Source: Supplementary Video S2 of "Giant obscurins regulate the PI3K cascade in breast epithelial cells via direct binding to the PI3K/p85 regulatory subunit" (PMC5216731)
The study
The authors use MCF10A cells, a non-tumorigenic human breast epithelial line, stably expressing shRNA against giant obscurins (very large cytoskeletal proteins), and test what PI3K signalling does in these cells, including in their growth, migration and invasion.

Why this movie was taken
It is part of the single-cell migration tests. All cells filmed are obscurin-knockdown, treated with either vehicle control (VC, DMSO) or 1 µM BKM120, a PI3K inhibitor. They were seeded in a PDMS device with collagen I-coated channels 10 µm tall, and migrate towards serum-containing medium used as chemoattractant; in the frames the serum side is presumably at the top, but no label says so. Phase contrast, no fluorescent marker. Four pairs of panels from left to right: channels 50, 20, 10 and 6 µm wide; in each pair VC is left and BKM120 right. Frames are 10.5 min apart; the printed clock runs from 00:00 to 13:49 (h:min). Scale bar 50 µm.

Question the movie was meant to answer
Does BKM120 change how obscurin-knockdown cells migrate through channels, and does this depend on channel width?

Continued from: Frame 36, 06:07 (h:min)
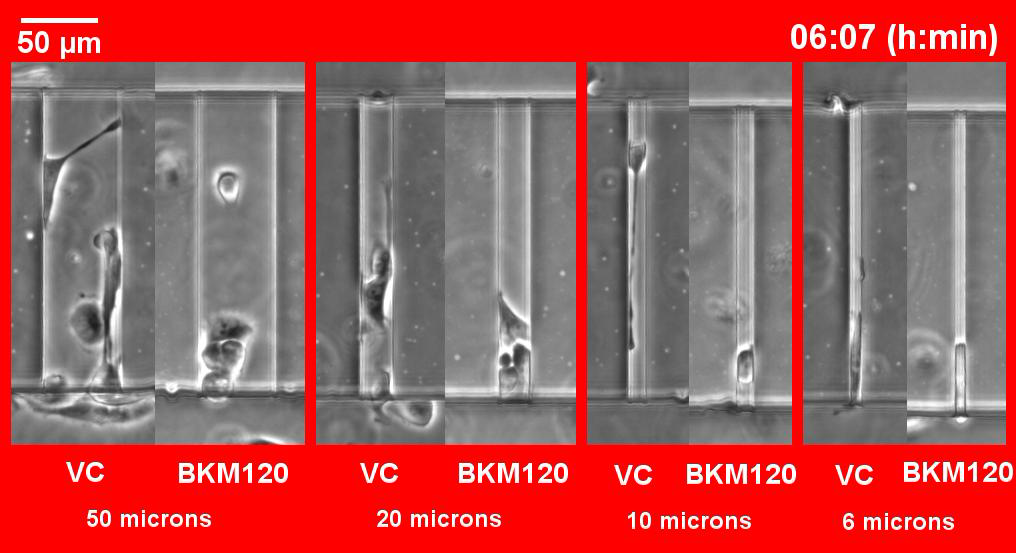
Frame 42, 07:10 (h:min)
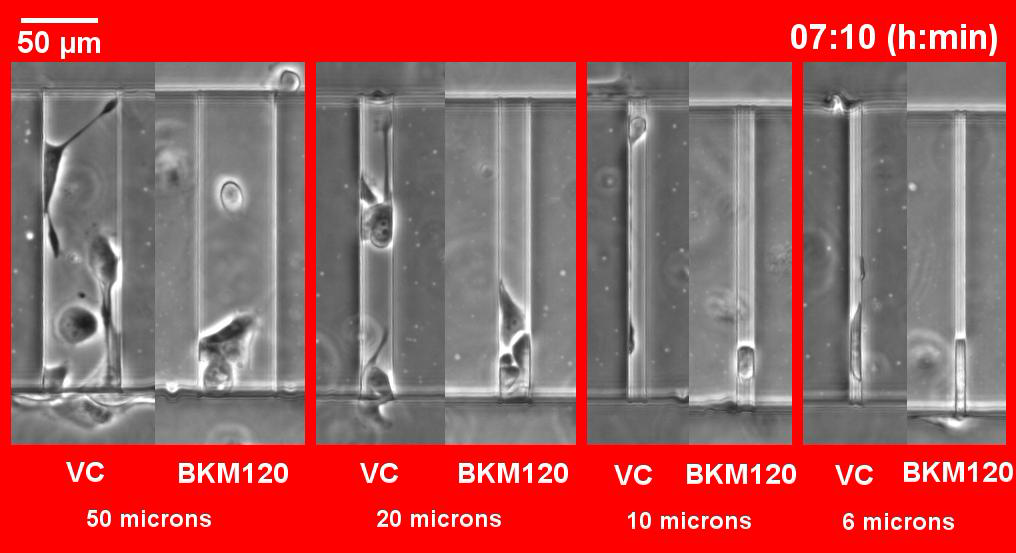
Control cells are now converting long stretching into rear release, and the 20 µm channel shows the sequence best. The paired cells send a fine process some 45 µm farther up one wall, nearly to the exit. Their trailing tail re-extends and touches a process from a cell at the entrance, then parts by 07:00, and the rear recoils into the rounded bodies, ending about 50 µm higher. Front anchorage plus actomyosin contraction probably pulls them up, while the entrance cell follows.

The 10 µm control gains roughly 18 µm and rounds near the exit; its tail thins almost beyond detection, leaving a dark lump behind, perhaps a stuck or torn-off remnant. The 6 µm control draws its rear fully inside, though its tip barely advances. At 50 µm the wall-spanning cell mainly stretches both ends.

Under BKM120, the 20 µm tip gains about 8 µm, and the cluster's upper cell tapers sideways without advancing. The 10 and 6 µm plugs barely move. Protrusion survives, but the large displacements remain in controls.

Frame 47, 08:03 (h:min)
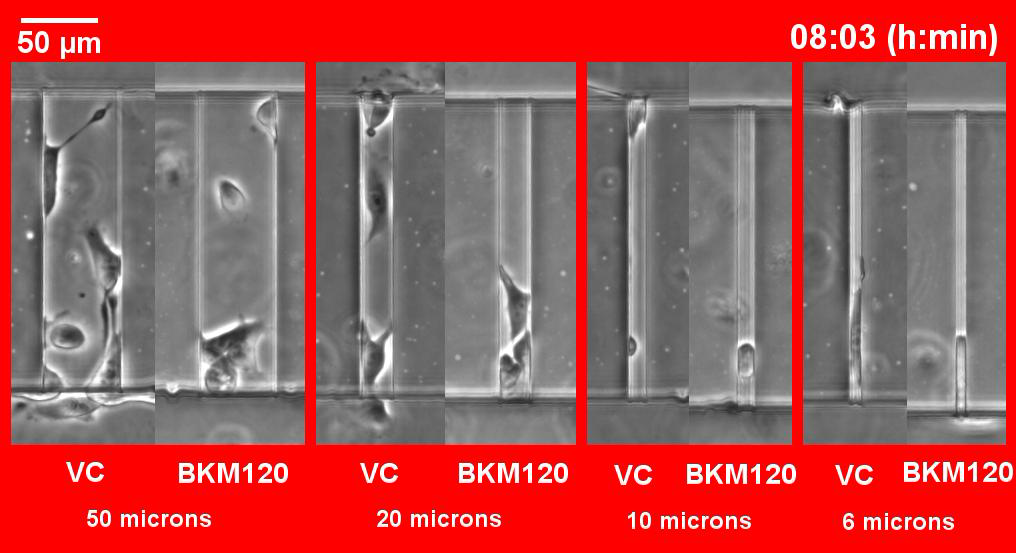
Control cells are now reaching the presumed serum side, showing how fast motility can become once a front is anchored and the rear lets go. In the 20 µm channel the pair separates: one cell's body runs about 70 µm to the exit by 07:52 (roughly 1.7 µm/min), then spreads a ruffling lamella outside, while its partner flattens and elongates with much less gain. Loss of cell–cell contact probably helped free the runner. The 10 µm control also reaches its exit, with a thin process now outside that may be its own; the remnant behind rounds up. At 50 µm the wall-spanning cell pulls in its lower tail by about 25 µm without front gain. The 6 µm control lengthens at both ends: its tip gains nearly 10 µm while its rear spreads several micrometres back toward the entrance, so it stretches more than it travels.

Under BKM120, the 20 µm tip gains about 10 µm, but the cluster and narrow plugs stall. A rounded cell at the far opening extends along a wall and enters backward, and the isolated round cell tapers. Motility thus persists, with direction perhaps less constrained, though one cell cannot show lost chemotaxis.

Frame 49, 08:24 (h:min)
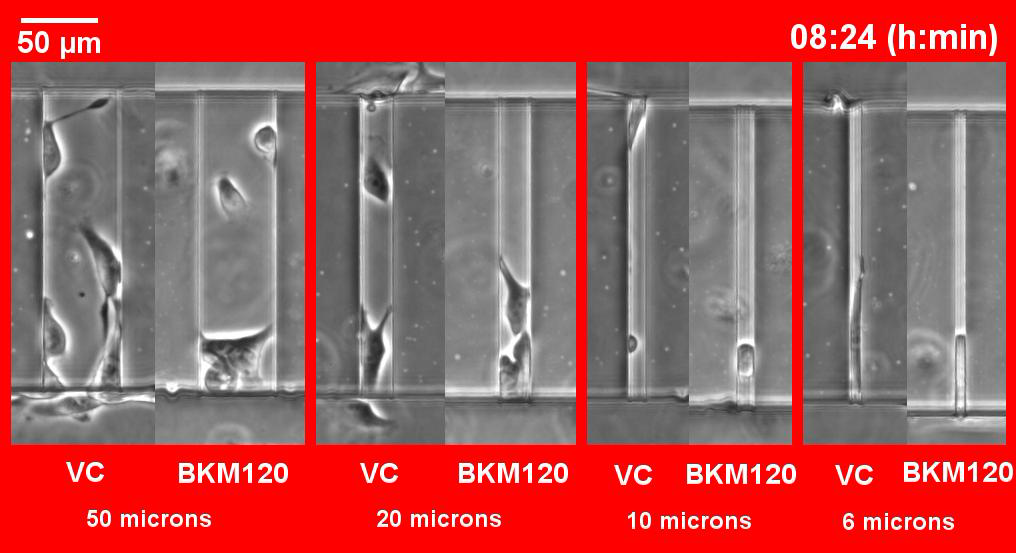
Control cells are now collecting their rears after long front anchorage. At 50 µm, the wall-spanning cell pulls its lower end up by about 25 µm and its body by roughly 15-20 µm, while the arm gripping the opposite wall swings only a few micrometres higher. Actomyosin contraction against that held front probably does this, the release it lacked earlier. Below, a rounded control cell reaches the wall and spreads along it within 20 minutes, so its rounding was reversible. At 20 µm the runner clears its remaining tail from the channel, its partner retracts about 25 µm of tail into a compact body, and the entrance cell extends along both walls. The 6 µm control still stretches instead: its tip gains nearly 10 µm, up to a dark wall-side lump that was there from the start, and its rear reaches back to the entrance.

Under BKM120, the 50 µm cluster stretches its upper edge to the far wall, forming a taut, concave span: it spreads sideways without advancing. The cell from the far opening moves about 15 µm farther inward, so the drug does not stop translocation. The narrow plugs stay put.

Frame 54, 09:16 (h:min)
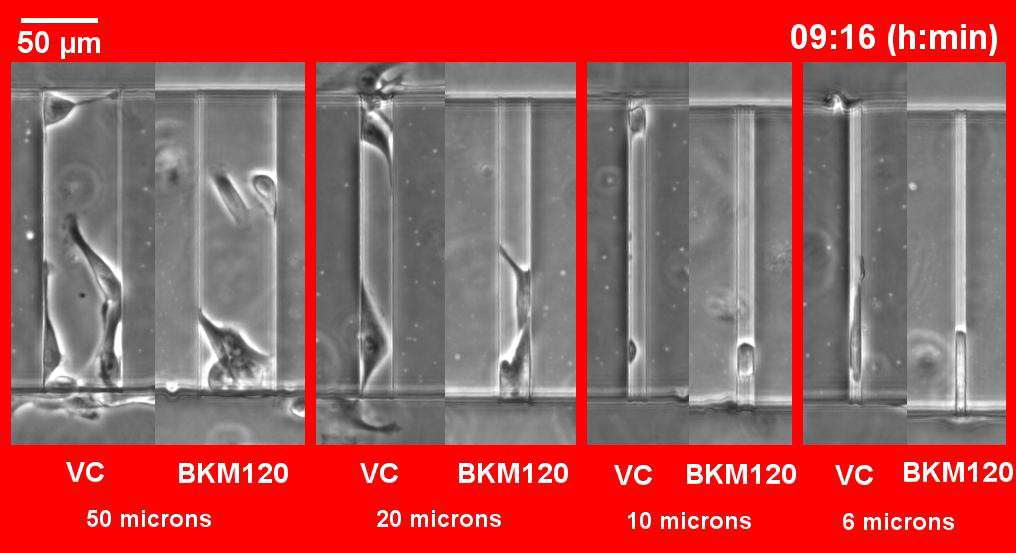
Control cells now convert anchorage into fast body transport near the presumed serum side. The 50 µm wall-spanning cell rounds and moves its body about 25 µm to the exit by 08:45 (over 1 µm/min), then re-spreads as a wedge with its arm still on the opposite wall. In the 20 µm channel, the runner's partner spreads across the full width, then reaches the exit, trailing a tail; the entrance cell releases one wall and extends about 20 µm up the other. The 6 µm control gathers its rear by roughly 13 µm without tip gain, while the 10 µm control compacts at the exit.

Under BKM120, the 50 µm cluster's span fails on one side, probably through adhesion loss under tension, and a point climbs the other wall by about 15 µm. The cell from the far opening travels about 30 µm inward, near 0.6 µm/min, so PI3K inhibition does not impose a general motility block, though this cell moves opposite to the controls. The isolated cell elongates; the narrow plugs stall.

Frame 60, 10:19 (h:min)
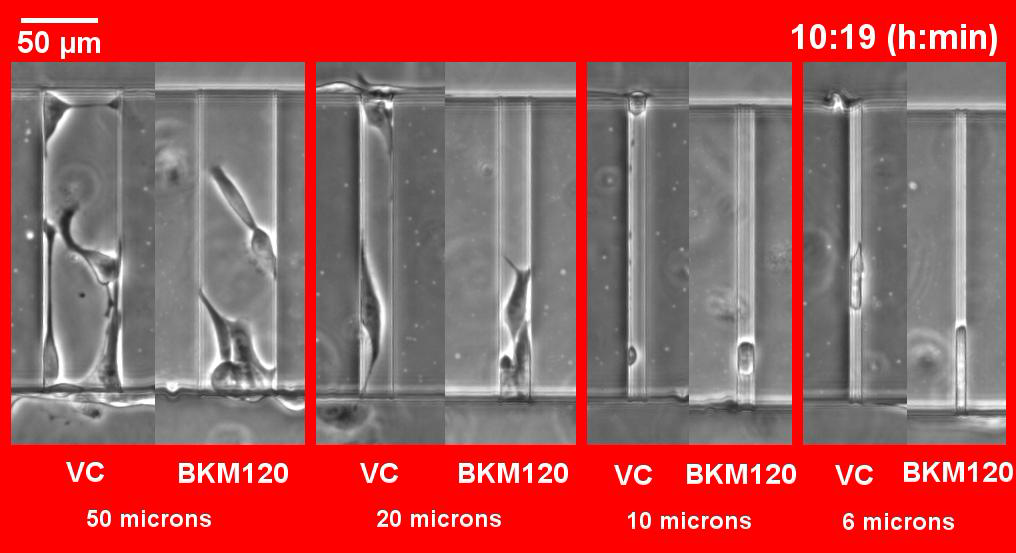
Control cells are now paying back stretch stored over hours. At 6 µm the cell draws its rear up steadily by nearly 50 µm (about 0.7 µm/min). Its tip stays beside the wall-side lump at first, then passes it after about 09:48, gaining some 20 µm overall, so the cell shortens into a compact column. Actomyosin contraction against a held front probably drives the early part; the narrow channel, or the lump, slows the cell but does not block it. The 10 µm control moves its front into the exit and leaves small fragments along the wall, supporting a tail that tore rather than released cleanly. At 20 µm the entrance cell extends about 25 µm up one wall with its rear still anchored; at 50 µm a wall cell gains about 25 µm and nears its neighbour's arm.

Under BKM120, the 50 µm cluster splits into distinct columns, one climbing a wall by about 13 µm, so cohesion is loosening. The backward-moving cell travels another 35 µm, slowing as it meets the elongated isolated cell. The 20 µm leader thins its long wall process and draws it back about 7 µm while its broad front holds, and the narrow plugs stay nearly still. The contrast at 6 µm is now large, but remains one cell per treatment.

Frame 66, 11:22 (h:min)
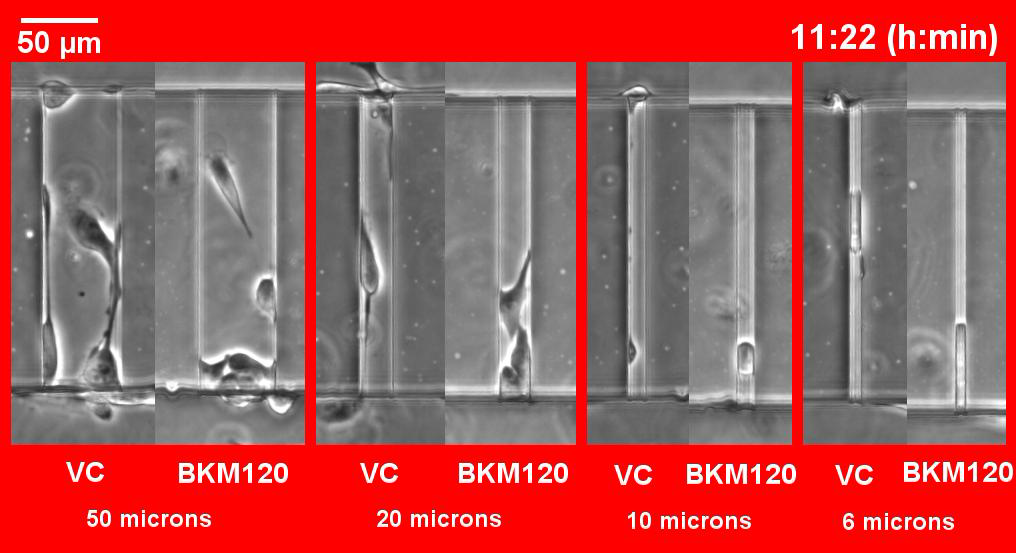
Control cells finish anchored stretching and move as whole bodies. At 6 µm, front and rear advance together by about 35-40 µm (roughly 0.6 µm/min), so protrusion and rear release are now coupled, and the rear passes the wall-side lump. At 20 µm, the former entrance cell climbs about 25 µm as its tail thins behind it. At 50 µm, the dark cell briefly touches its wall neighbour, withdraws, then broadens and shifts its body up by roughly 20 µm; the neighbour's tip gains a similar distance. The 10 µm control bulges out of its exit but keeps its rear inside, straddling the mouth.

Under BKM120, the two linked 50 µm cells part after 11:01: the upper recoils into a taper with a faint lamella toward the exit, and the lower compacts nearer the entrance. This resembles contact inhibition with possible repolarisation. The cluster's wall-climbing column collapses by about 40 µm, mostly after 11:12, so its loosening was temporary and adhesion probably failed under tension. The 20 µm leader finally loses its old wall process and extends along the opposite wall by about 10 µm, so it switches grip more than it travels; the narrow plugs stall.

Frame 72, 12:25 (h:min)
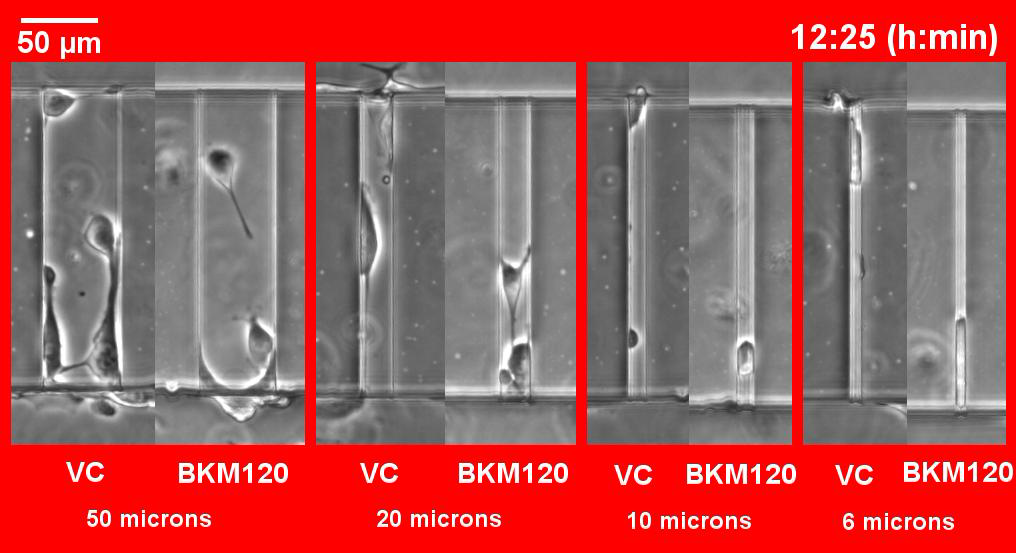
Confinement now gives the control cell its most consistent travel, while control cells in the wide channel lose ground. At 6 µm the cell again moves front and rear together by about 45 µm (0.7 µm/min) and nears the exit. At 20 µm the body gains about 18 µm and sheds its long tail, while a flat cell spreads back in from the exit. At 50 µm the dark cell rounds against its wall without advancing, and its neighbour's tip recoils about 50 µm into a knob, mostly after 11:54; its earlier gain was stretch, not travel. The lowest cell bridges the entrance to that neighbour. The 10 µm control, still straddling its mouth, draws its outer bulge in and extends its rear about 10 µm back down the channel, so reaching the exit was not leaving it.

Under BKM120, the 50 µm cluster sinks into a smooth concave edge held at both walls, probably by contractile tension, as its bodies thin or back out. The backward-moving cell continues about 25 µm to meet it; its former partner keeps a thin anchored tail. The 20 µm leader now does travel: gripping both walls, it brings its body up by about 20 µm to a tip that hardly moves, drawing out a thin tether behind. The 6 µm front gains about 5 µm, the 10 µm plug almost nothing.

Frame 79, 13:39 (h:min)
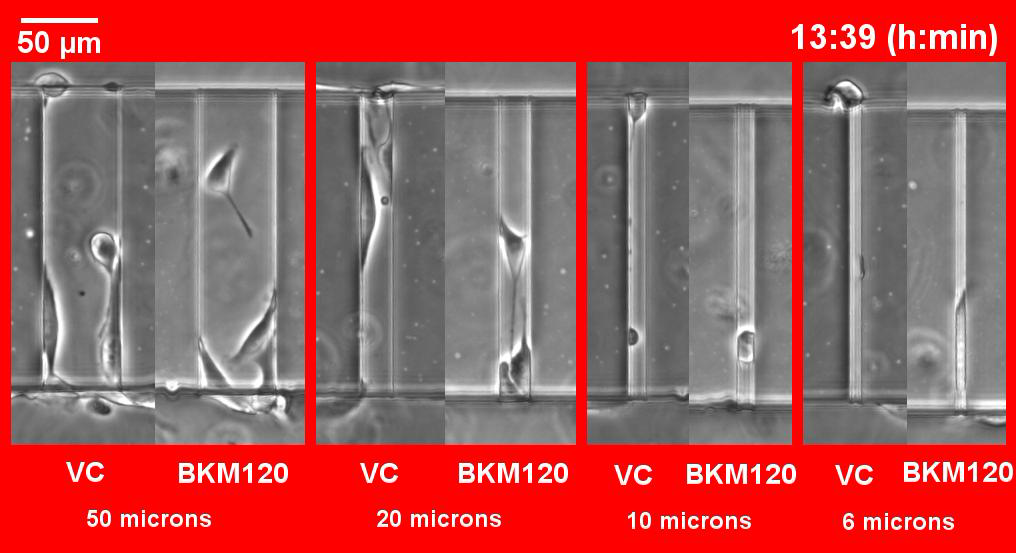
The control cell completes its passage through the 6 µm channel: its rear clears the last 50 µm or so in a little over an hour (still roughly 0.7-0.8 µm/min), and it gathers outside as a phase-bright mass, so tight confinement did not prevent exit. At 20 µm, the control front stretches about 25 µm to meet the cell spreading in from the exit while its rear hardly moves. At 50 µm, the bridge to the wall neighbour lets go at that neighbour's side by 13:18 and recoils. The neighbour's knob re-spreads into a flat spindle, while the dark cell's head slips back about 10 µm.

Under BKM120, the 50 µm concave edge gives way into separate wall-bound pieces, and the formerly backward-moving cell lengthens up the wall by some 25 µm, suggesting repolarisation after contact. The upper cell points toward the exit with its tail still anchored. The 20 µm leader advances front and body about 20 µm on a stretched tether. The 6 µm cell speeds up: its tip gains 15-20 µm and its rear, now fully inside, follows by nearly 10 µm; the 10 µm plug moves 6-8 µm at both ends. Confined treated cells are therefore slow and intermittent rather than immobile or unable to bring up their rears, though with few cells neither the drug nor the width effect is secure.

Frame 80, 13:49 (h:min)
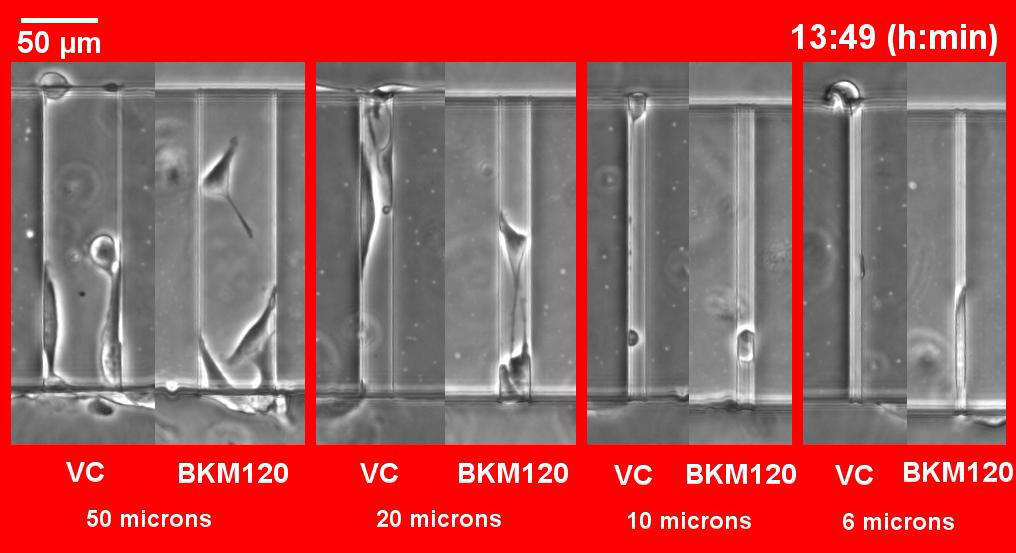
The system changes little in this last interval, and the clearest motion is front extension in a treated cell. At 50 µm, the upper BKM120 cell pushes its tip about 5 µm toward the exit and its side corner reaches the nearer wall. Its body does not follow and its thin tail stays fixed, so it stretches without travelling, as if rear adhesion outlasts contractile pull. The treated 6 µm tip gains perhaps 3 µm, while the 10 and 20 µm cells hold. Controls mostly rest: the dark 50 µm cell's head slips back 1-2 µm, and the 6 µm cell stays gathered outside.

Over nearly 14 hours, control cells reached the exit at every width, while no treated cell followed from the entrance became clearly visible doing so. The treated cells still protruded, retracted and, in the narrow channels, slowly moved front and rear together. This fits PI3K inhibition slowing protrusion and its persistence rather than abolishing crawling, though neither PI3K activity nor contractility is reported here. No width clearly rescues treated cells; with so few cells, width dependence remains unresolved.

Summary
Obscurin-knockdown cells crawl by extending a front, anchoring it on collagen and then freeing the rear, probably through actomyosin contraction, although this knockdown is known to weaken RhoA activity and contractility (PMC4226704). Controls first stretched and reshaped, then travelled in bursts. The 10 µm front advanced at about 0.4 µm/min from 02:58 to 06:07 while its tail lagged. One 20 µm cell reached the exit by 07:52, the 10 µm cell by 08:03 (it then straddled the mouth) and one 50 µm cell by 08:45. A 6 µm control process withdrew by 00:31; entry succeeded around 04:43, the cell stretched until about 09:30, then moved at 0.6-0.8 µm/min and was outside by 13:39. Other controls retracted or stayed near the entrance.

Under BKM120, 50 µm cells compacted into a cluster (01:55 to 05:04), spread between the walls by 08:24, and later separated without sustained advance. The 20 µm cell advanced on a stretched tether. The 10 µm cell lost about 15 µm by 01:55, then crept forward as a compact plug, front and rear together. The 6 µm cell crept, speeding up after 12:25. BKM120 thus left retraction, spreading and slow whole-cell movement, while fast, persistent protrusion looked weaker.

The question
The movie answers partly. BKM120 is associated with slower, less persistent migration: 09:16 and 13:49 show controls at the exits of the 20, 10 and 50 µm channels, then the 6 µm channel, while treated cells followed from the entrance remain inside. Width dependence is unresolved. Every width favours controls, but one to a few cells per panel started at different positions and times. The treated 20 and 6 µm fronts gained roughly 70 and 45 µm by 13:49; the 10 µm front ended only 7 µm ahead, though its rear moved about 25 µm. The companion LY294002 movie agrees in part: a treated 10 µm cell crossed most of its channel without exiting by 08:13, while the treated 6 µm cell stayed near the entrance. At 6 µm, the control stalled from 08:24 to 09:37 with its tip beside a lump present from 00:00, so an obstacle rather than confinement may explain it.

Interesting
1. Tail left behind. The 10 µm control leaves a dark body that rounds and persists from about 07:10 to 13:49. It grew as a swelling within the thin tail from about 03:20 and beads remained along the wall, favouring torn cytoplasm, with adhesion outlasting cell integrity, over a small second cell. Confidence is moderate; nuclear and membrane labels would distinguish these.

2. Treated cells cluster. At 50 µm they compact while controls disperse. PI3K inhibition might favour cell–cell adhesion over collagen traction, or cells may simply gather because they protrude less. Confidence is low; E-cadherin imaging, cadherin blocking and sparse seeding, with many channels, would test it.

3. Motile cell moving inward. A treated cell enters from the far opening and travels at about 0.6 µm/min against the presumed gradient; a linked pair parts after 11:01, and it turns to extend up the wall after meeting the cluster. Movement is clear; impaired chemotaxis and contact inhibition are guesses. Testing needs a labelled gradient, reversed or uniform serum, a PIP3 reporter, and controls seeded at both ends to compare directions and contact outcomes.

